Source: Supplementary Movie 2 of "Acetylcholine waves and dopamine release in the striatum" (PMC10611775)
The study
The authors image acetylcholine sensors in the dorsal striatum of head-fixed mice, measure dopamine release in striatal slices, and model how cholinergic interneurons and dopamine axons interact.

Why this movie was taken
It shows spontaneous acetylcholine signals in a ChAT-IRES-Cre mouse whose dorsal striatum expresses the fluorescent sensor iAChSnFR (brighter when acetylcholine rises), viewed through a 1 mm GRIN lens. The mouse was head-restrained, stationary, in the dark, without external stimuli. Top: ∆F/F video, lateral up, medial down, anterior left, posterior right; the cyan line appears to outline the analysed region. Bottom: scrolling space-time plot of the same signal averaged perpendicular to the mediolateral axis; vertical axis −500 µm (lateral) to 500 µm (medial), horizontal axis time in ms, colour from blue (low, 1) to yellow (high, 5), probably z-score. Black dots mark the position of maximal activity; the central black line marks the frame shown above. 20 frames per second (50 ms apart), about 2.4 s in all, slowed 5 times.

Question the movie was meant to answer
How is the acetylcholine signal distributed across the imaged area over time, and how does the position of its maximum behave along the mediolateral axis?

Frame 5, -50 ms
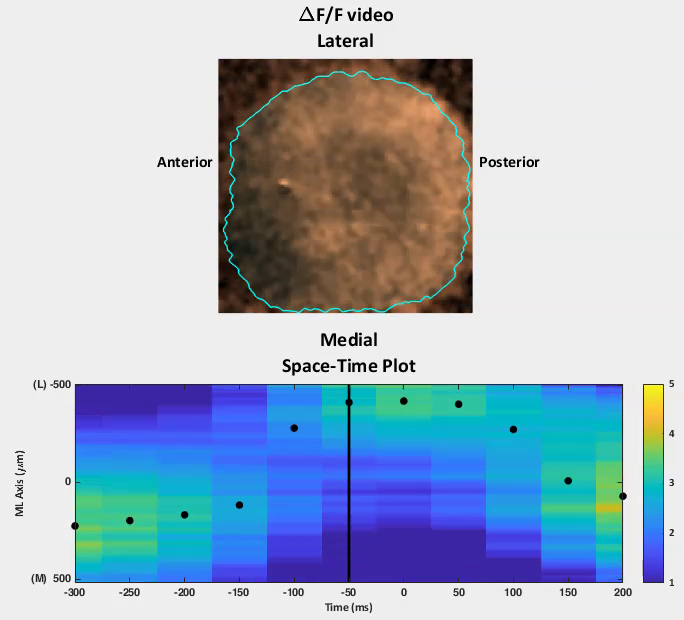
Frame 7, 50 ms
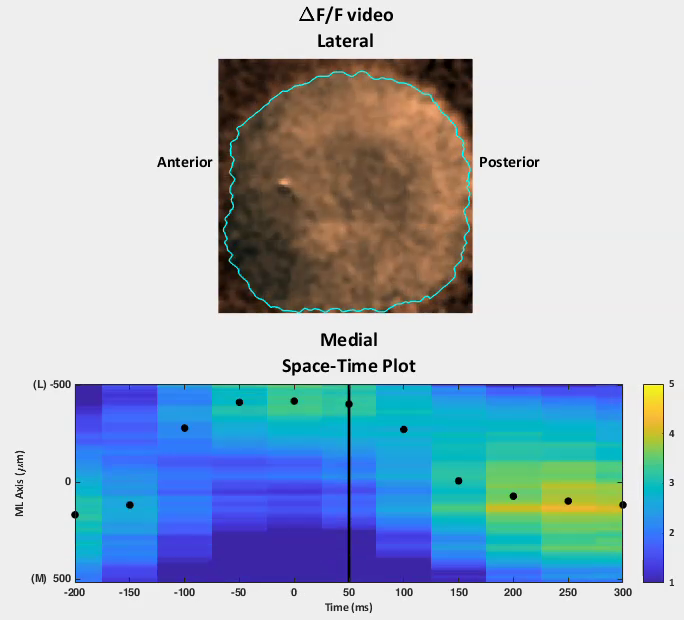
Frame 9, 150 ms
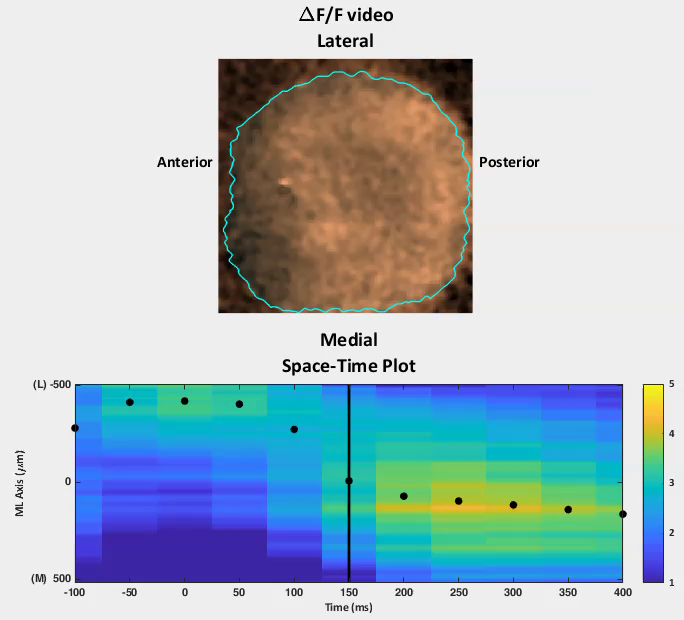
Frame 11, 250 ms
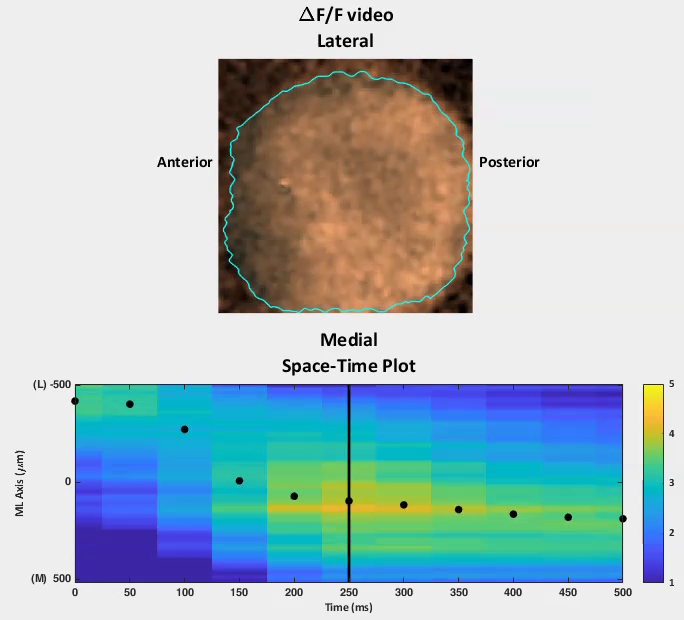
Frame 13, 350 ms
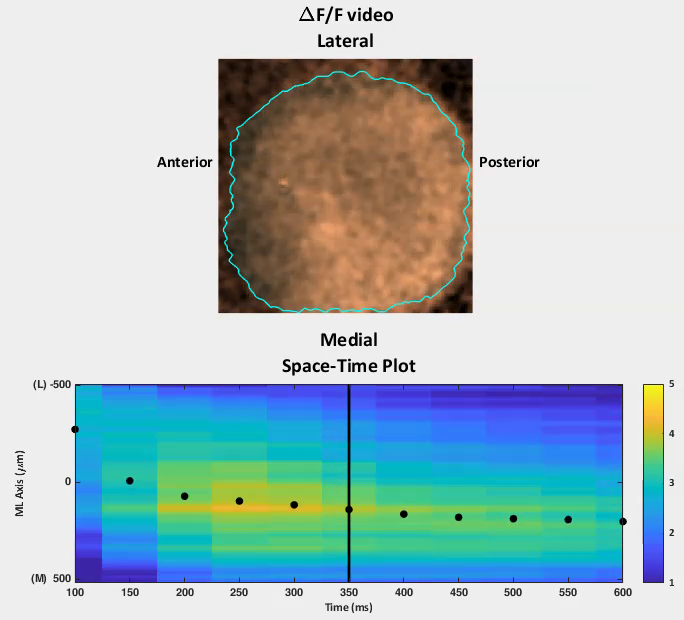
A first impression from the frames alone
The stronger lateral burst comes with less medial and central loss than the weaker one. Seen: in the first lateral episode the lateral signal peaks near 3.3, the centre falls to about 1.6 and everything beyond about 250 µm medial reaches the floor. In the second, lateral signal saturates near 5, yet the centre rises above 3.4, tissue 200 µm medial holds near 3, and only the far medial edge reaches the floor. Inference: this is opposite to a simple rule in which more lateral release causes more medial suppression. A similar antisymmetric change riding on a separate broad rise would fit. Broad shared drive plus regional competition could produce it, as could a fixed optical component plus true release.

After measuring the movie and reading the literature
Image shift probably mimics opposing acetylcholine changes
In both lateral episodes of one movie the lateral-up, medial-down pattern rises and falls with the shift-like change of one fixed speck and is nearly equally large, while the whole-field brightness differs, so it is probably image movement added to a global brightness change rather than regional competition, though only one speck shows it.

The first reader saw something real, in two of two lateral episodes of one movie. Read back through its colour bar, the weaker episode (0 ms) peaks at 3.3 with the centre at 1.55 and tissue beyond 250 µm medial at the floor. The stronger one (1250-1300 ms) saturates near 5 while the centre stands at 3.6-3.7 and tissue 200 µm medial at 3.0-3.2. About a quarter of rows are clipped then, so I recovered unclipped values from the video, whose row brightness follows the plot closely.

Unclipped, the comparison changes character. Lateral-minus-medial swings by 4.6 units in one episode and 4.5 in the other. Subtracting one peak frame from the other leaves a nearly uniform offset over 99% of pixels. So the second episode is nearly the same tilt on a brighter field, which is the additive reading the first reader suggested.

What makes the tilt? One small bright speck turns into a bright-lateral, dark-medial pair in both episodes and relaxes in between. A fixed object shifting along the mediolateral axis would do this in a ratio image. The pair follows the field tilt at r 0.96-0.97, and frame to frame at 0.94, with equal peaks. The correlation beats all 44 time-rolled controls, although the best of those reaches 0.88 because there are just two similar episodes. The tilt is a smooth ramp along the same axis, and a synthetic shifted disc reproduces ramp, pair and unchanged mean. Acetylcholine has no obvious way to invert across 32 µm on one speck. I infer residual motion as the main source of the tilt, at about 70%.

Several tests did not help it. No second fiducial was found: 88 candidates against 90 in control intervals. The lens rim shows no consistent shift. Fine texture did not separate episodes from controls. The tilt is 14% larger in the second episode although the speck's rise is equal, and a model fitted to early frames underpredicts the second lateral peak. Movie 1 gave no support, so nothing here extends to other recordings. Movement size in µm and its cause are untested without raw frames. A real movement-locked gradient remains possible.

The global component is separable: the late medial brightening begins with the speck flat. It may be acetylcholine, but blood volume, focus and lamp changes are not excluded.

The paper reports motion correction but, in the passages and Fig. 1 examined, neither compares lateral amplitude with medial loss nor tests residual motion. A reviewer noted that movement state was ignored. A later striatal study used a null sensor. The deciding check is raw frames with speck tracking, then null-sensor mice. Any regression of medial on lateral change should include displacement.

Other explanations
1. Real acetylcholine gradient locked to small movements, with image motion accompanying it (about 13%). For: Howe et al. report cholinergic bursts at movement transitions (abstract only); the ramp is not perfectly proportional to the dipole; no second fiducial. Against: a linear ramp along the shift axis, following the dipole in rise and fall (r 0.98-0.995 within limbs), needs only displacement.

2. Broad shared cholinergic drive plus true lateral-medial competition, speck coincidental (about 10%). For: two modes suffice, mean separable. Against: it does not predict a sign-inverting dipole across about 32 µm, nor equal antisymmetric size when lateral peaks differ.

3. Tilt, focus or haemodynamic change producing the ramp (about 7%). Not excluded; rim test uninformative.

4. Clipping as the cause of the contrast: rejected, the unclipped video gives the same centre and medial contrast.

5. Pre-event level as the main cause: rejected, field mean moves in opposite directions (-8.6 against +25 grey levels).

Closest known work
Nearest opened: PMC10611775, the source. Same movie and waves; does not separate a common from an antisymmetric mode or test residual motion. What is left as new is only a caution about this one movie.
- PMC12137636 (opened, passages): striatal ACh3.0 fibre array with 405 nm and null-sensor controls for haemodynamic and motion artefacts; artefacts found were mostly slow and small. Shows the missing control; fibres, not GRIN imaging.
- PMC12711930 (opened, passages): iAChSnFR two-photon imaging in dorsal striatum, motion corrected and edge-cropped against lateral motion; heterogeneous responses without clear propagation across its field. Different scale and task.
- PMC6224482 (abstract only): motion artefacts in fluorescence imaging of waves in contracting hearts, reduced by tracking. Same class of artefact, different tissue.
- PMC6457892 (abstract only): cholinergic bursts at movement transitions; supports rival 1.
- PMC10570354, PMC12119086 (abstracts only): widefield indicator and haemodynamic occlusion background.
No paper on motion in this movie was found in 7 searches.

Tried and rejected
- Clipping as the cause: rejected with unclipped video.
- First outline mask was empty, redone in a check.
- Single brightness-to-z calibration poor (r 0.72); row-by-row fits worked.
- Fine change against texture gradient: r 0.05-0.06, no support.
- Fine texture as motion evidence: dropped, a control reaches 0.277.
- Early-frame model predicting later frames: r 0.97-0.999 from lateral edge to 150 µm and 150-250 µm medial, 0.67-0.80 further medial; lateral amplitude underpredicted.
- Other fiducials: 88 candidates against 90 in controls, no confirmation.
- Rim tracking: no consistent shift.
- Movie 1 tracking and texture: no support.

